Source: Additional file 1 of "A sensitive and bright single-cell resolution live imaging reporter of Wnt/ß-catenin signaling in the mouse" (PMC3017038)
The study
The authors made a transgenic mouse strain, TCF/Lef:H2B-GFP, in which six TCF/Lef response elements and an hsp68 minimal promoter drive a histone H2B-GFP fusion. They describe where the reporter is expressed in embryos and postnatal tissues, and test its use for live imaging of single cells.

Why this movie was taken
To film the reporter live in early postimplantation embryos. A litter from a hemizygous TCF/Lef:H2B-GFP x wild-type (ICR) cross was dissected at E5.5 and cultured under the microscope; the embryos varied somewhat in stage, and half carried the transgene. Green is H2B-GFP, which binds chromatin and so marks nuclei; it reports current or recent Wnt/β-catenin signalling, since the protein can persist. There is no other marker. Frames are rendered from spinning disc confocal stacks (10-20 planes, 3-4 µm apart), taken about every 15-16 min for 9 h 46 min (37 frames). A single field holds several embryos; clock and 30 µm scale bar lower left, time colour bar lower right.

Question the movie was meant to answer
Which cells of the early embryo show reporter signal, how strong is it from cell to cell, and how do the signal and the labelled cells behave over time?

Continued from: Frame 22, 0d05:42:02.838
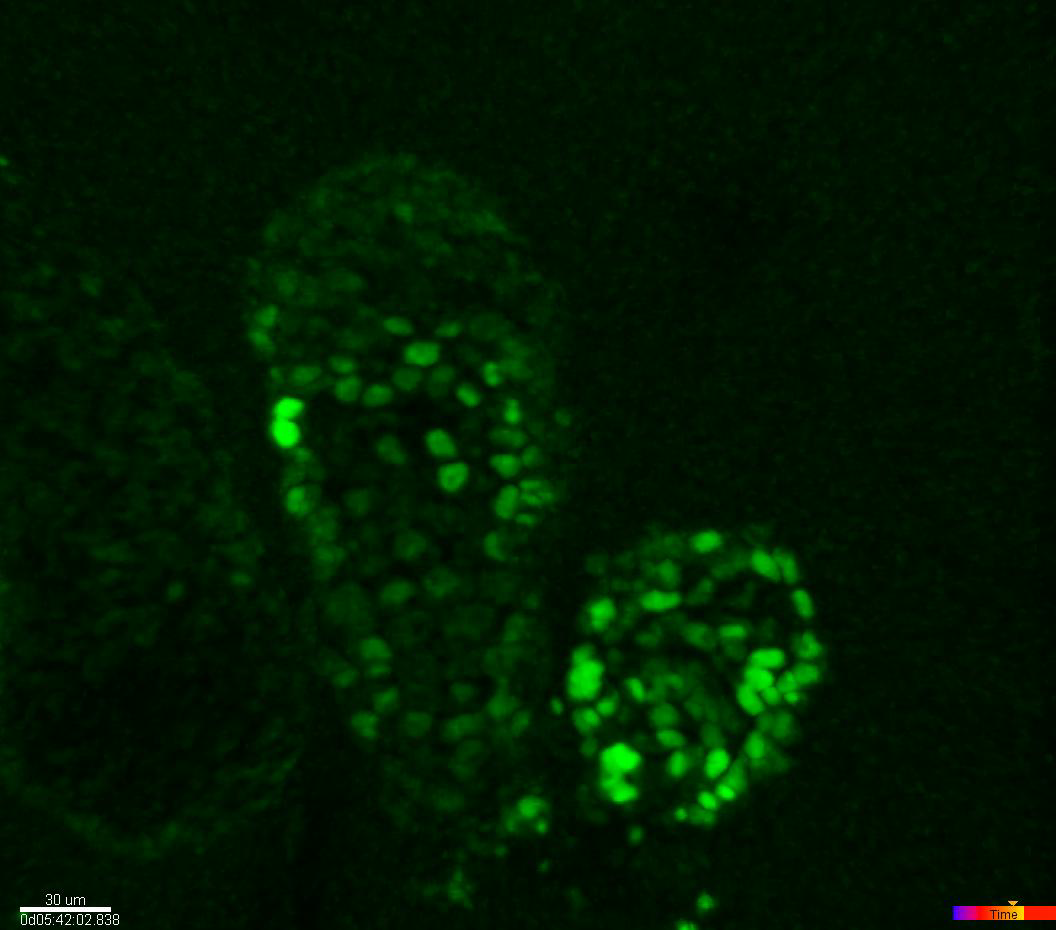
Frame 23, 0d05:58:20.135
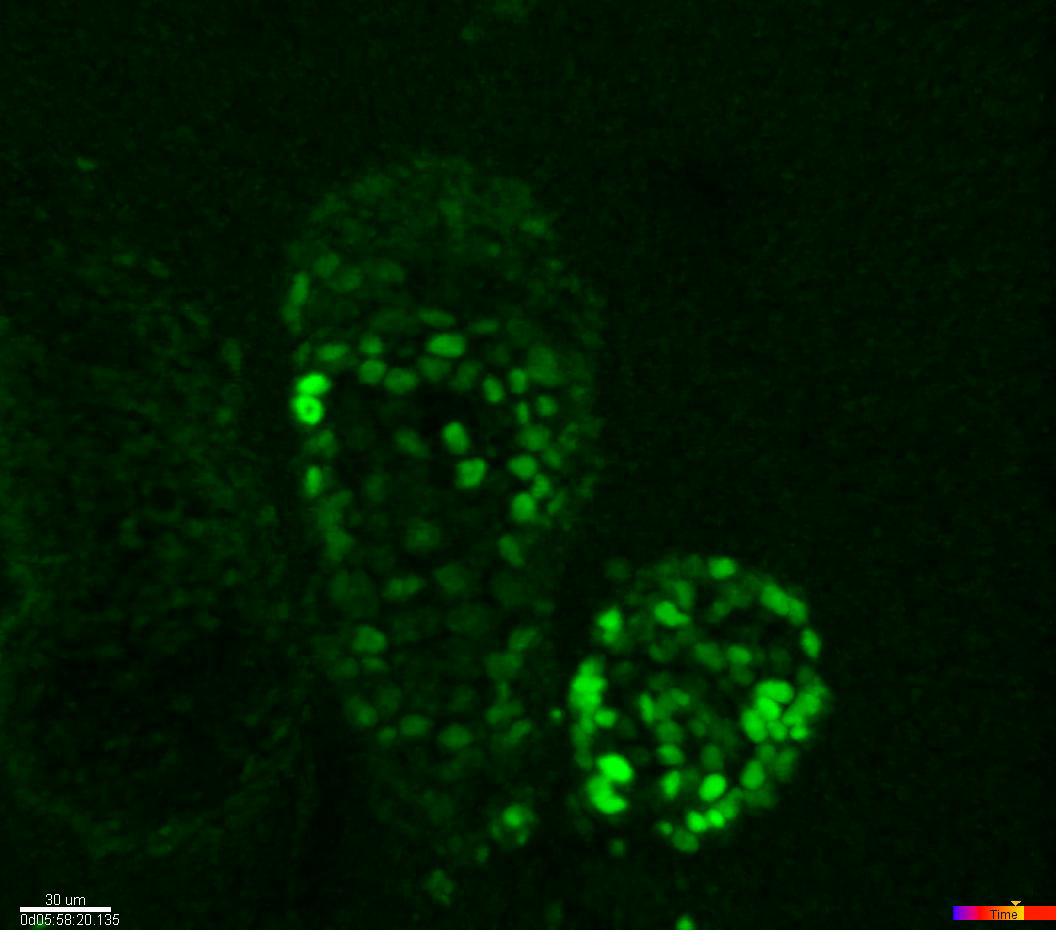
Mitosis spreads among the reporter-positive cells on the large embryo's middle flank. A nucleus that was a compact bar at 5 h 42 min is now two bodies about 8 µm apart, as in late anaphase or telophase, and both keep the label. Beside it, the nucleus with coarse, parallel streaks is replaced by two separate nuclei, so those streaks were probably separating chromosome sets, although crowding makes this second division less certain.

The large embryo's long-lived bright edge pair may also be changing state: its lower nucleus turns from a filled disc into a ring, about 9-10 µm across with a small dark centre, while its partner stays a smooth oval. If this cell is entering mitosis, the ring would be prometaphase chromosomes around the spindle seen end-on. The plane could instead cut through a large nucleolus, which lacks H2B-GFP, since embryonic cells often have prominent ones and the embryo has shifted about 10 µm. A plate or two bars next would favour mitosis. The mid-embryo pair remains about 12 µm apart.

The smallest embryo drifts and turns slightly, yet its strong rim clusters persist, and its lower bright clump separates into an oval and a curved mass, probably adjacent or overlapping nuclei. No dim region visibly gains reporter.

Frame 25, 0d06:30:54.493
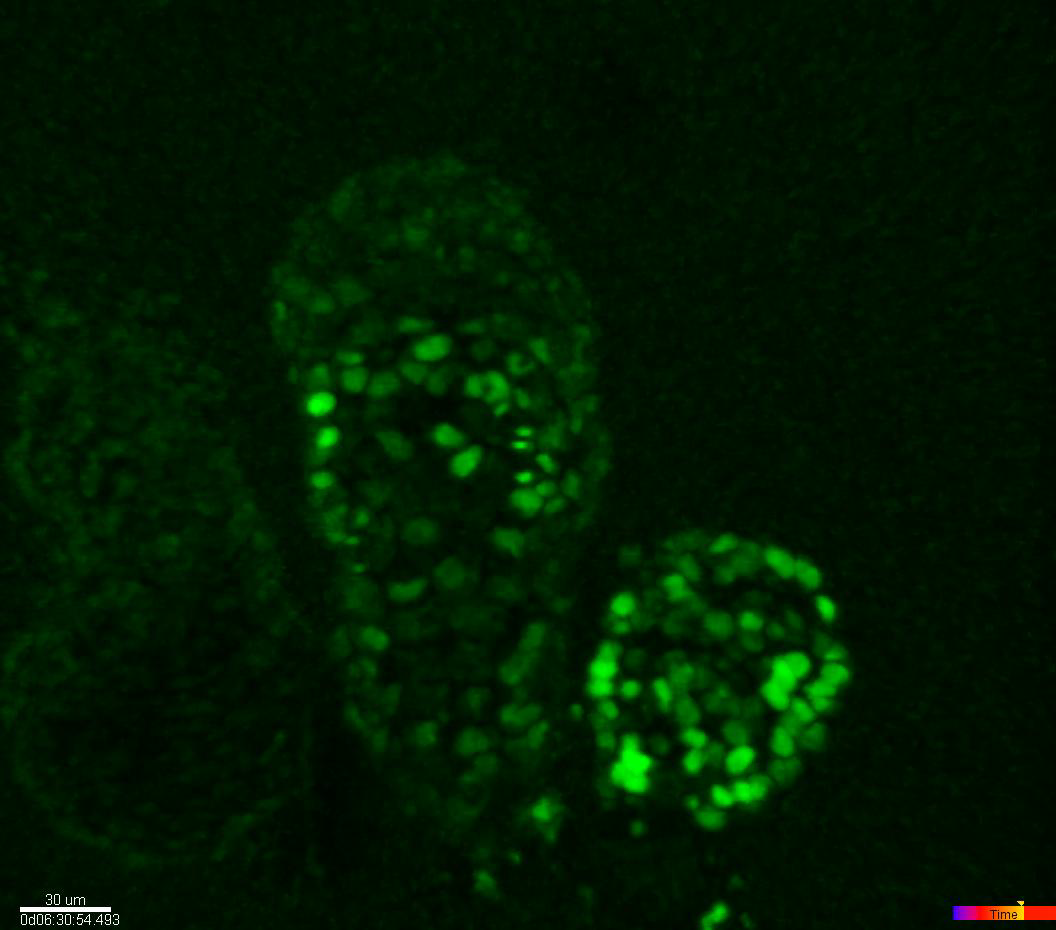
One cell of the large embryo's long-lived bright edge pair divides. Its ring of chromatin gives way at 6 h 14 min to two compact, roughly parallel bars about 9 µm apart, lying on either side of the ring's expected position, while the partner nucleus stays large and round. Three very bright bodies thus stand where two stood before, as expected when prometaphase passes through anaphase, and each daughter inherits the strong label. By 6 h 31 min one daughter lies about 11 µm from a brighter body in which its sister and the partner probably overlap.

On the opposite flank two neighbouring cells divide in the same interval. Their separate nuclei at 6 h 14 min are replaced at 6 h 31 min by four compact bars in a row, read best as two segregating pairs, each about 11 µm apart like the earlier divisions. The two innermost bars, only 4-5 µm apart, are then one daughter from each cell, not sisters.

In the smallest embryo, the two bright lower-rim nuclei align as parallel ovals, then become a lobed cluster, probably by overlapping. Its strong and weak cells otherwise keep their pattern.

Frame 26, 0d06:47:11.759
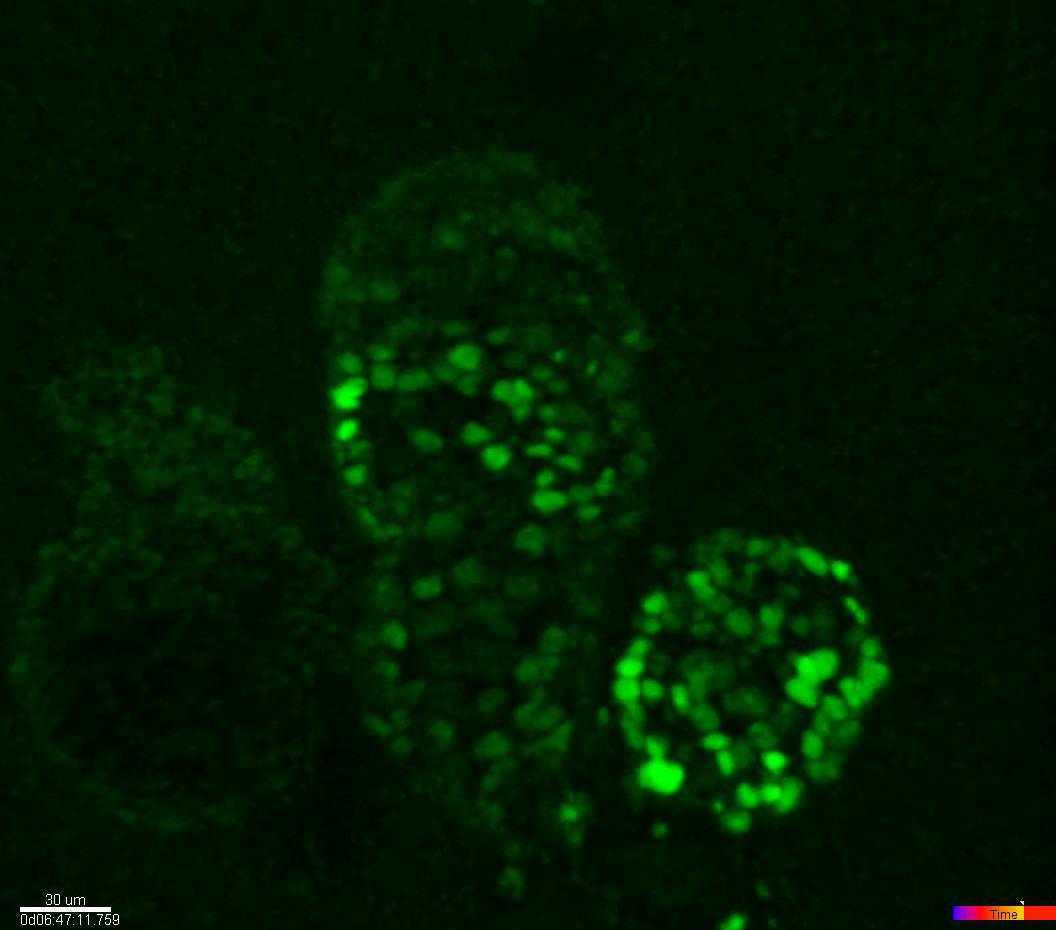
The two neighbouring cells that segregated on the large embryo's flank move on to rebuild daughter nuclei. Their four sharp bars broaden into ovals; the two inner ones, from different mothers, now lie about 7 µm apart, while one sister pair stays about 10 µm apart and the other opens to about 13 µm. All four keep H2B-GFP, which reflects label inherited through mitosis. Farther toward the domed end, a C-shaped, condensed nucleus seen 16 minutes ago is replaced by two small compact bodies about 12 µm apart. This is probably prometaphase followed by segregation, though tilt makes the link less certain.

At the edge, the daughter that separated stays about 11 µm from the brighter body. That body now shows two lobes, consistent with its sister overlapping the undivided partner. The mid-embryo pair barely changes.

In the smallest embryo, one rim nucleus thins from an oval to a streak about 9 by 3-4 µm lying along the surface. This could be a metaphase plate, or a flattened visceral endoderm nucleus tilted edge-on. The lower-rim cluster again merges into one mass, consistent with overlap. Strong and weak cells remain interspersed.

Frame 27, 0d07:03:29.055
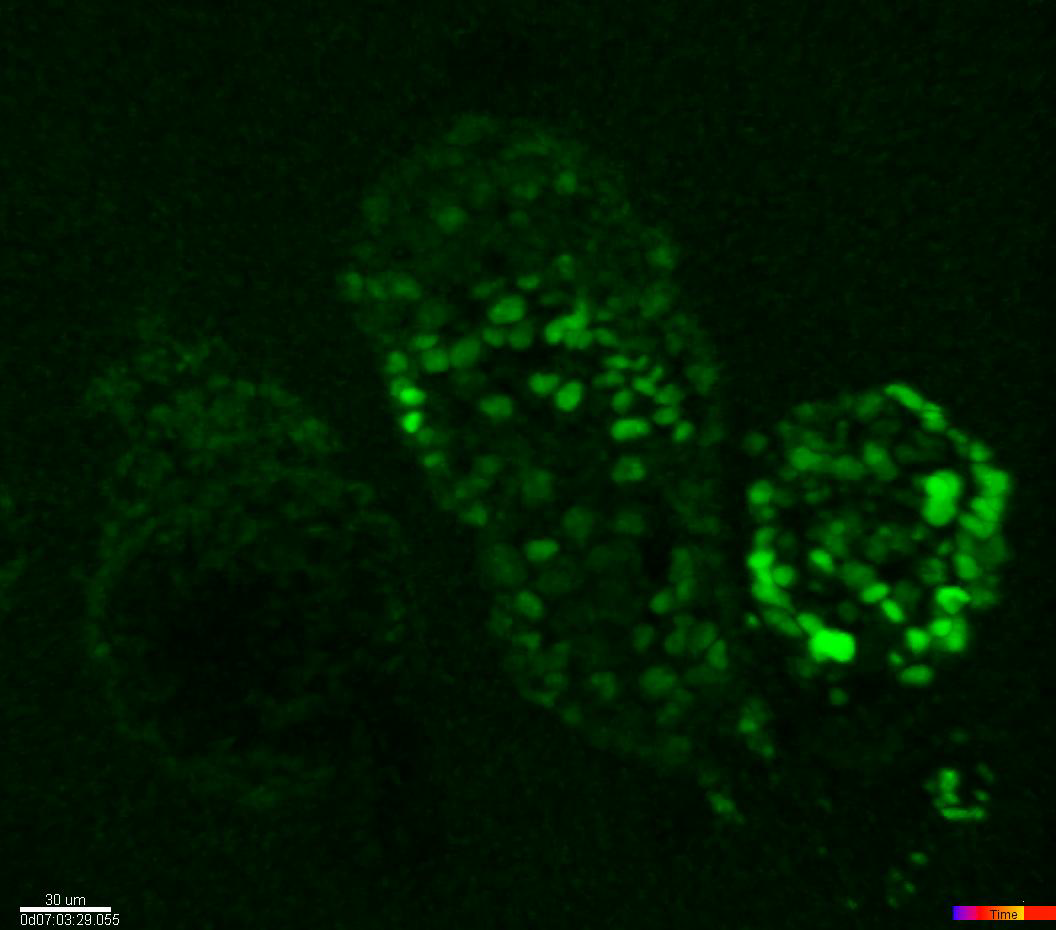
The embryos' reporter patterns travel with their tissues, even during the fastest drift in this part of the recording. In 16 minutes the smallest embryo moves about 65 µm and turns slightly while the large one swings, yet strong nuclei remain among weak ones. This supports inherited cell-to-cell differences rather than a new wave of Wnt signalling. On the large embryo's flank another, dimmer cell probably divides: one broad nucleus is replaced by two slim bodies about 7 µm apart, beside the daughters of the earlier divisions. Weakly reporting cells therefore divide here as well as strong ones.

In the smallest embryo, the thin rim nucleus stays a surface-hugging streak without separating into bars, and neighbouring rim nuclei now line up as flattened profiles. A tilted visceral endoderm nucleus is therefore more likely than the metaphase plate I suggested. The bright interior cluster turns into two stacked round lobes, consistent with overlapping nuclei seen from another angle. A crescent near the lower rim could be an oblique prometaphase ring or an indented nucleus.

The large embryo's two main bright edge bodies sit closer, about 9 µm apart, and its mid-embryo pair stays together.

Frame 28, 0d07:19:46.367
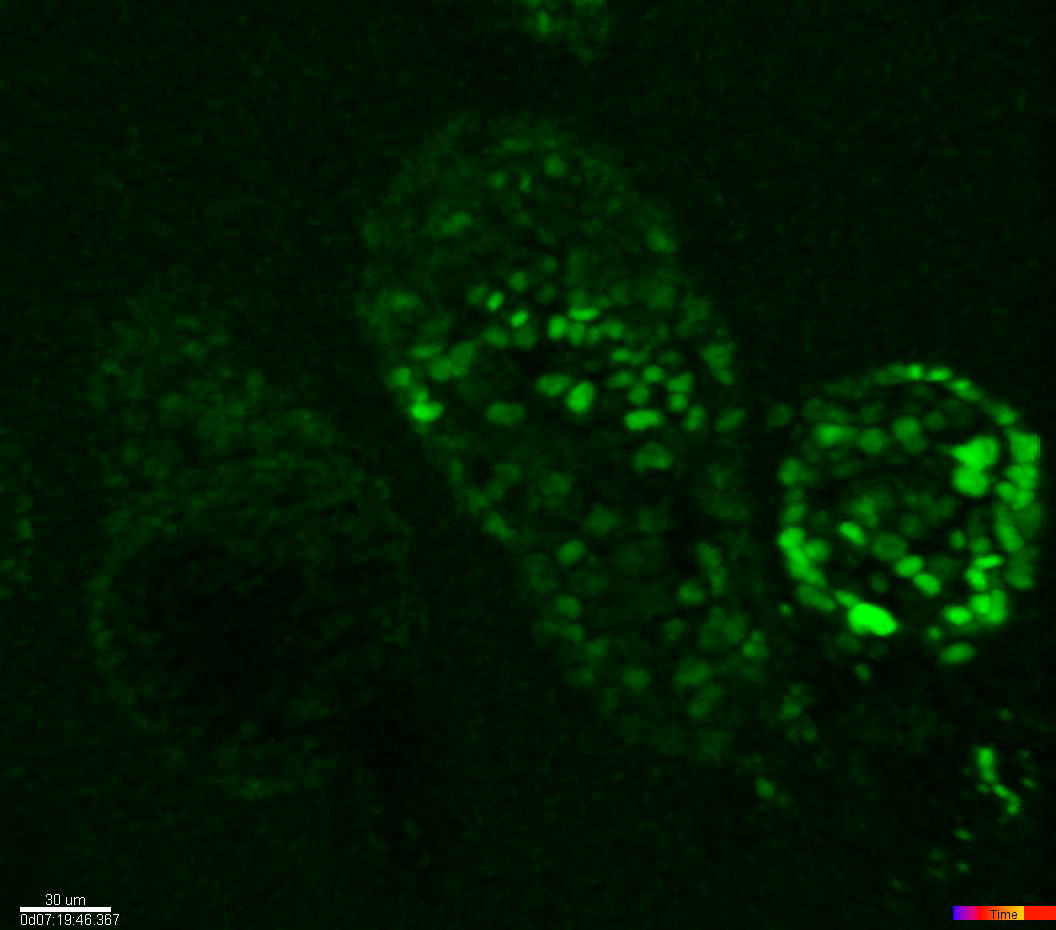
Another labelled cell in the large embryo has segregated its chromosomes, in the middle region where reporter-positive nuclei are concentrated. The single broad, bright oval seen 16 minutes ago is replaced by two short, parallel bars about 9-10 µm apart, one on each side of its former position and aligned across the line joining them. This fits anaphase or early telophase, with H2B-GFP going to both daughters. Nearby, a thin bar about 9 by 3 µm emerges from what was an irregular clump; it is most likely a daughter of the 5 h 26 min division, previously overlapped and now seen flat, not a metaphase plate.

In the smallest embryo, the crescent is replaced by a thin bar and an oval about 7 µm apart. That could be a division, but their unequal shapes and orientations leave overlapping neighbours possible. The stacked interior pair remains two bodies, and the strong-weak pattern persists through a drift of about 15 µm.

The large embryo's bright edge nuclei merge into one wide spot, probably overlapping again as the cylinder tilts.

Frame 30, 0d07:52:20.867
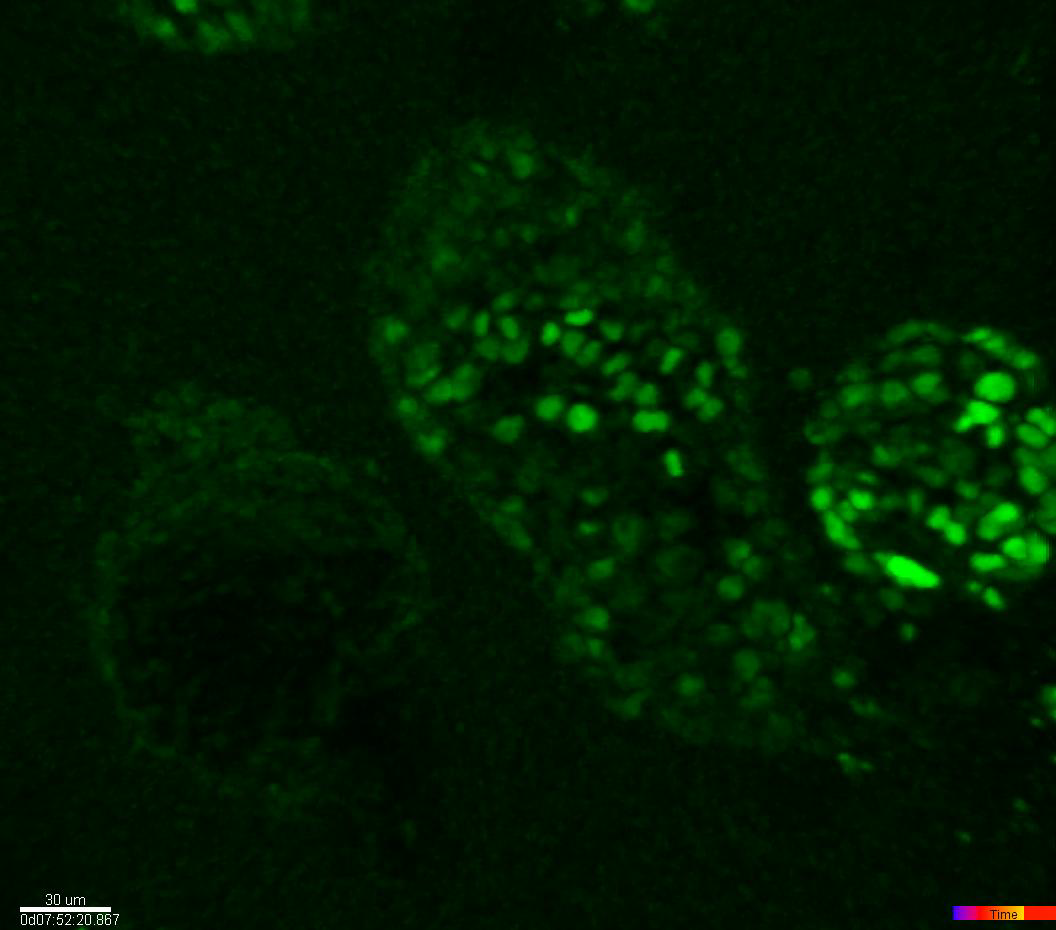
Two labelled cells in the large embryo go through mitosis, now in its narrower half and at that half's border with the reporter-rich middle. In the narrower half, a thin chromatin plate about 9 µm long at 7 h 36 min is followed by two short bars about 10 µm apart, on either side of its expected position. This fits metaphase giving way to anaphase or telophase. At the border, a moderately bright oval nucleus, about 12 by 8 µm, becomes a brighter bar about 9 by 5 µm, probably a metaphase plate. Its brightening is best explained by compaction of H2B-GFP-bearing chromatin, not fresh Wnt signalling.

The middle-region daughters broaden into ovals still about 9 µm apart, supporting mitotic exit. The thin bar beside them thickens without splitting over 33 minutes, as expected of an interphase daughter.

The bright edge nuclei are seen as two bodies at 7 h 36 min and then as one much dimmer body, probably through tilt; a weaker neighbour about 14 µm away keeps its distance throughout. In the smallest embryo, the stacked interior pair resolves into at least three bodies, indicating overlap. The faint embryo stays faint, consistent with lacking the transgene.

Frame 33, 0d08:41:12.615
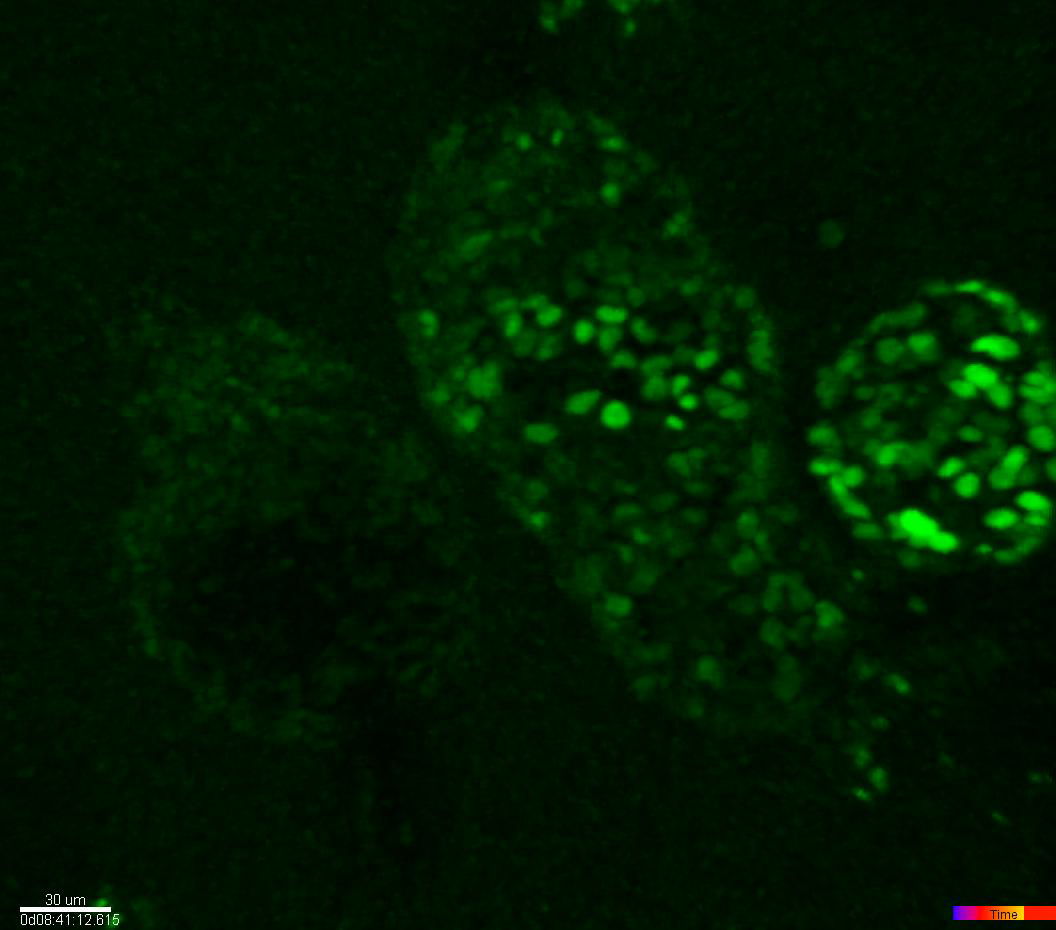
Two neighbouring labelled cells in the large embryo divide in succession, on the border of the reporter-rich middle, so mitosis continues where Wnt reporter is strong. The suspected metaphase plate there splits by 8 h 09 min into two bodies about 9 µm apart, mainly across the plate's long axis, confirming division; its daughters dim as they decondense and stay side by side. Next to it, a broad oval nucleus condenses by 8 h 25 min into a bright bar about 9 µm long, and by 8 h 41 min two compact bodies lie about 8 µm apart, perpendicular to it. Compaction explains this transient brightening.

More distinct nuclei appear in the domed end; tilt is as likely as new reporter expression. A speckled ring at the flank at 8 h 25 min is gone next frame, while a faint round body lies outside, so it was probably a detached cell.

In the smallest embryo, flattened rim nuclei form a clearer outer layer, supporting visceral endoderm, and the strong-weak mixture persists.

